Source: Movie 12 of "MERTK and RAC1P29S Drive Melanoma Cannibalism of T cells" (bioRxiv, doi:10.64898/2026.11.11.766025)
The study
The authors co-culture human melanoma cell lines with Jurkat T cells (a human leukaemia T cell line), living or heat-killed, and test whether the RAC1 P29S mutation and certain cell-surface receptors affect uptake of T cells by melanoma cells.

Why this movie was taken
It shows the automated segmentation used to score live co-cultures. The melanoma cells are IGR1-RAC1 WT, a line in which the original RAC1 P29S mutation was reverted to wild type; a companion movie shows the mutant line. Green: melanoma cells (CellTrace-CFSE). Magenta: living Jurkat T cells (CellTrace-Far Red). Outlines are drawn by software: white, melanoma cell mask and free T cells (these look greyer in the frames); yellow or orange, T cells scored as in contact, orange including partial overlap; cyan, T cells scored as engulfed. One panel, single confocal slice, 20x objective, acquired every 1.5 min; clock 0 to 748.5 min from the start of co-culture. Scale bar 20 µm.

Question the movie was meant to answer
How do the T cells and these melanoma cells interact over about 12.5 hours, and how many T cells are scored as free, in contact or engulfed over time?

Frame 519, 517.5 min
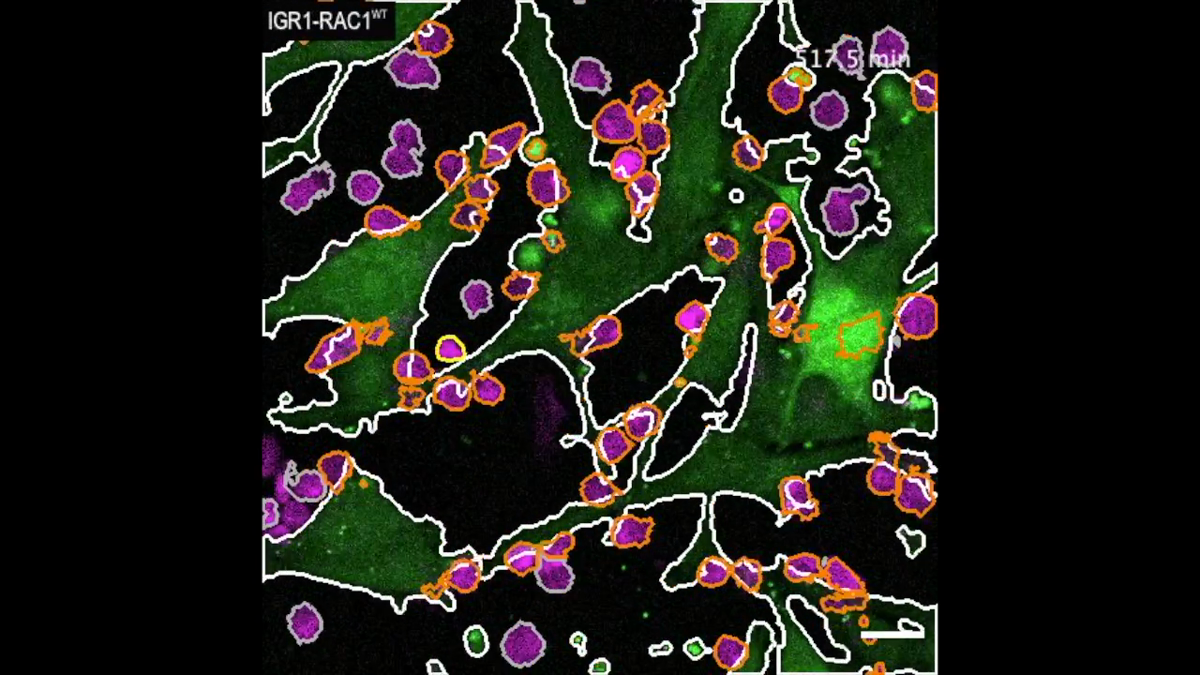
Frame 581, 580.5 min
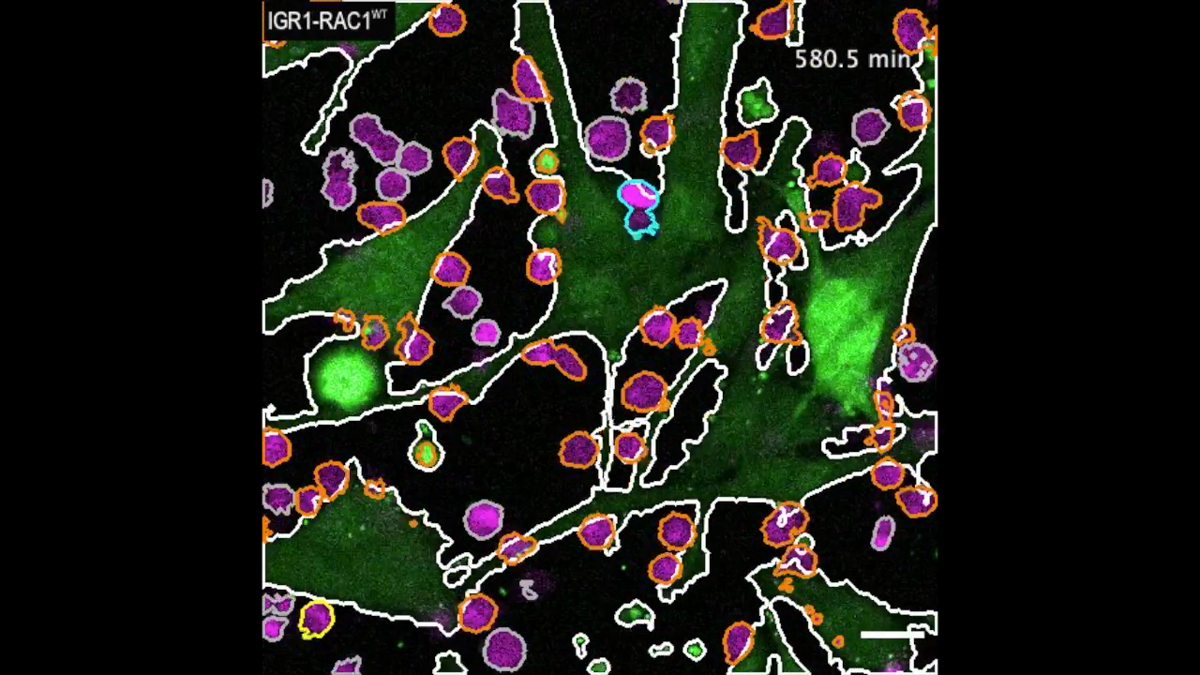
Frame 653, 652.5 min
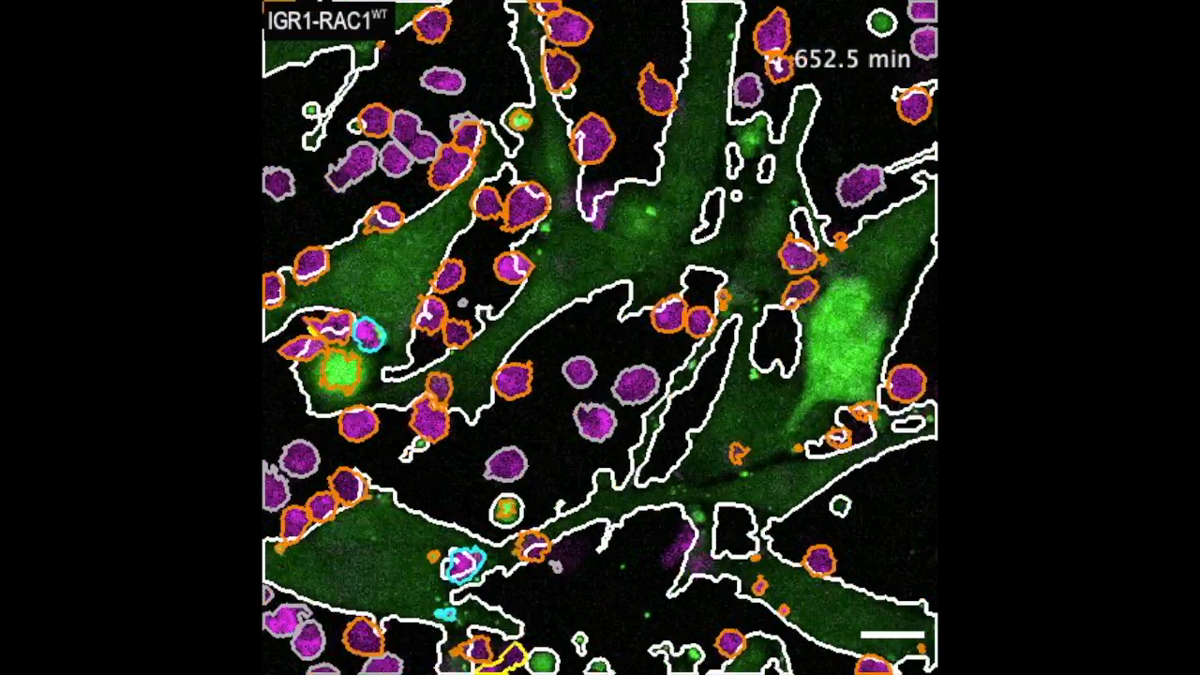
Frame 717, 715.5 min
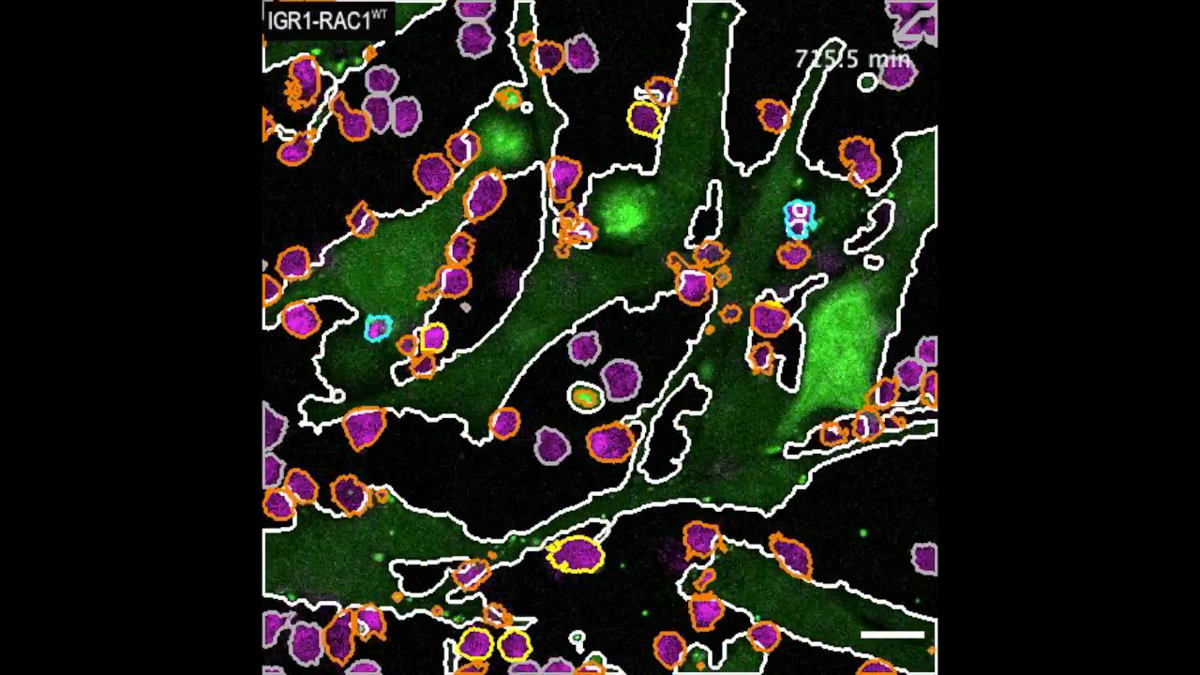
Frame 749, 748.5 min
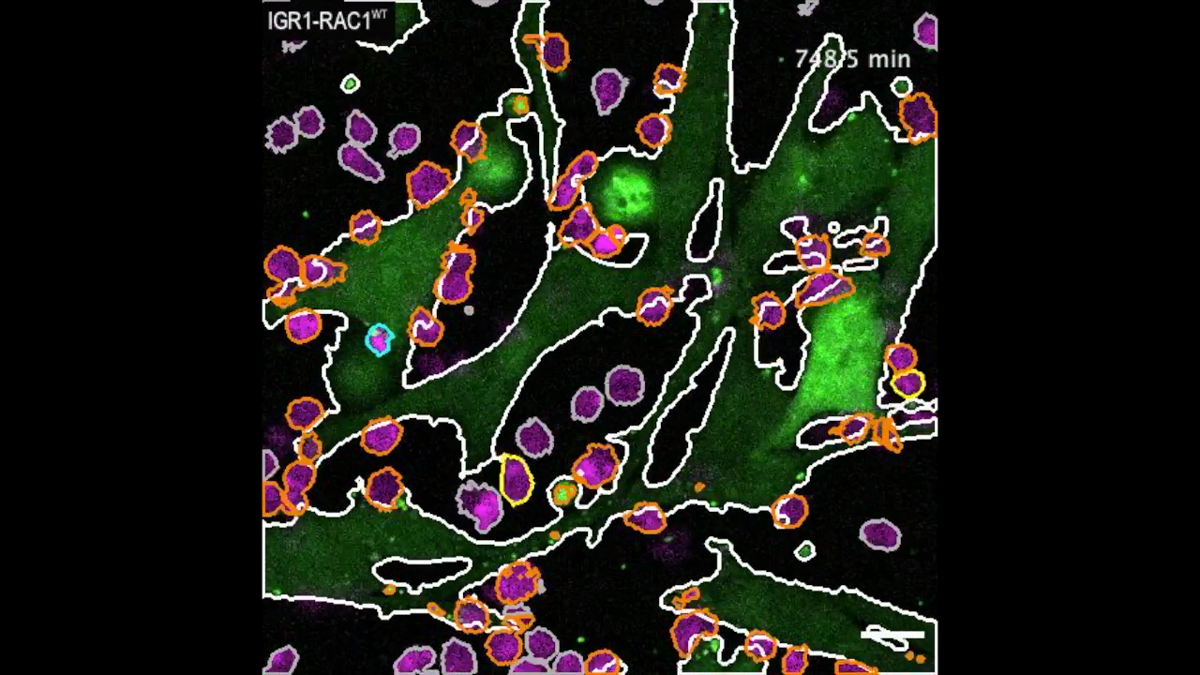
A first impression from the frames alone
A T-cell-sized, melanoma-dye body stays put for about an hour, then travels like a motile cell. Seen: a body with bright melanoma dye, boxed as a T-cell contact and also carrying its own melanoma outline, stays in the gap from about 556 to 620 min and has a teardrop tail at 598-620 min. It then moves right and up between sampled frames at 640, 652, 661 and 684 min, and is lower again at 748 min. My estimate is a path of roughly 80 µm in about an hour, similar to the crawling T cell in the corridor. Known: T cells can take membrane and protein from cells they touch, and motile cell fragments exist. Inference: it could be a Jurkat cell loaded with melanoma material, a crawling melanoma cytoplast, or a dead fragment dragged by T cells or flow. T cells nearby also shift between 661 and 684 min, so passive transport is a serious alternative. The notes list such bodies but do not follow this one's movement.

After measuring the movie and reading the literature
A loose tumour-cell fragment comes free and drifts
One small bright piece of melanoma cell sticks to the dish for over an hour, comes loose just as a moving T cell reaches it, and then wanders between cells; it never shows the shape of a crawling cell, so it is most likely drifting debris, though what carried it is untested.

The event is real, and it is one event. A bright CFSE body, under about 9-10 µm across, enters the focal plane between frames 543 and 545, below the left and central melanoma cells. I followed it in all 103 decoded frames to 749. It wanders for about half an hour, comes to rest against a small green speck, stays within about 1 µm for over an hour, then leaves at 637 and covers 114 µm of path and 51 µm net in 72 min before being caged among T cells. The 'tail' is the speck, which has its own outline before the body reaches it.

The decisive tests (annexin V, nuclear dye, actin inhibitor, raw channels) cannot be run here, so what it is and what moved it remain inferred.

What starts the journey is visible at finer sampling. A large T cell appears beside the body at 635, abuts it at 637 and follows behind it for the next steps. The coincidence is seen, once; that the T cell knocked it loose is inference.

Is it then crawling? In no frame does it show a front or tail of its own; it stays a compact ellipsoid that changes orientation. Its one-step D of 0.019-0.030 µm2/s fits a loose sphere near a surface, if the gap is 0.1-0.5 µm. One similar body in Movie 11, mostly without a T cell beside it, gives 0.018, without persistence, and later sticks.

Several measurements go the other way. From 637 to 685 direction is kept more than chance allows (p about 0.03 after allowing for window choice). Neighbouring T cells do not share its displacements. It is faster than every comparison body, and an 8.7 µm smooth sphere in Movie 6 moves well below the thermal estimate (0.004), as do dead Jurkats in Movie 4; those may be partly stuck. Slow flow or brief pushes could explain the drift, but I demonstrated neither. I therefore put passive movement at about 70% and self-propulsion at about 10%.

Its Far Red is near that of equally bright melanoma cytoplasm and about half that of T cells, so a dye-loaded Jurkat is unlikely. In most frames (89 of 103 above a 2% orange-pixel cut) the software still draws T-cell colour inside it. The Methods describe no bleed-through correction, so this body was probably scored as a T cell in contact; I tested one object and claim nothing about the totals.

The paper does not describe it, though Fig S3B'' shows it or one like it. Melanoma cultures are known to shed loose, dye-positive bodies of this size (PMC10093843). What is left as new is one track. Low interest.

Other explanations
Crawling melanoma cytoplast, about 12%. For: the persistent segment; mean step 4.2 µm per 3 min, above the 90th percentile (2.75) of 62 T-cell tracks in the same movie and level with the fastest live Jurkat window in Movie 7 (4.2); dead Jurkats far slower. Against: no protrusion or polarity in 103 frames, start coincident with T-cell arrival, no persistence at 685-737.
Towed or pushed throughout by T cells, about 10%. For: T cells lie close after release (mostly 7-12 µm from its centre). Against: no shared displacement over 56 steps; it changes neighbours.
Jurkat cell loaded with melanoma material, about 5%. For: B at 48-69 is slightly above the melanoma median of 47. Against: within or near the melanoma spread, about half the T-cell value, and no T-cell shape change.
Drift, splice or tracking jump, under 3%. Against: while stuck it stays within about 1 µm as T cells move around it, and the contact sheet keeps one body in view.

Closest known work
Nearest opened: PMC10093843 (keyword passages). Melanoma cultures release non-adherent, often spherical, CellTracker-positive, membrane-bound bodies, from under 1 to over 10 µm, many 5-10 µm, some with DNA, compatible with apoptotic bodies or large oncosomes. Same: source, size, shape, retained dye, non-adherence. Left as new: only the track of one such body among T cells; I read no single-body tracking there.
Not opened (abstracts in search results): PMC10563152, apoptotic bodies segmented in time-lapse of cell-interaction assays with melanoma; PMC4484459, 1-10 µm large oncosomes from shed blebs; PMC13419584, motile neutrophil cytoplasts, the analogue of the motile reading in another cell type; PMC9378696, passive particles moved by swimming microalgae, an analogue of pushing.

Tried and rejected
A first tracker jumped onto outlines and was replaced. Coupling to T-cell displacement: none found after release. While stuck, a weak correlation with the nearest T cell appeared (r=0.27, p=0.012) on sub-micron steps; not interpreted. Step size near T cells 5.3 µm (n=8) against 4.2 µm away (n=48): the direction expected of pushing, but too few near steps and not tested. A slower control tracker for Movies 4, 6 and 7 returned no output; a simpler one ran on Movies 4 and 7 and did detect fast live Jurkats in Movie 7 (up to 4.2 µm per step, net up to 38.5 µm). A 4.7 µm body in Movie 6 also moved persistently (23 points, exponent 1.34, net 42 µm); its cause was not examined.

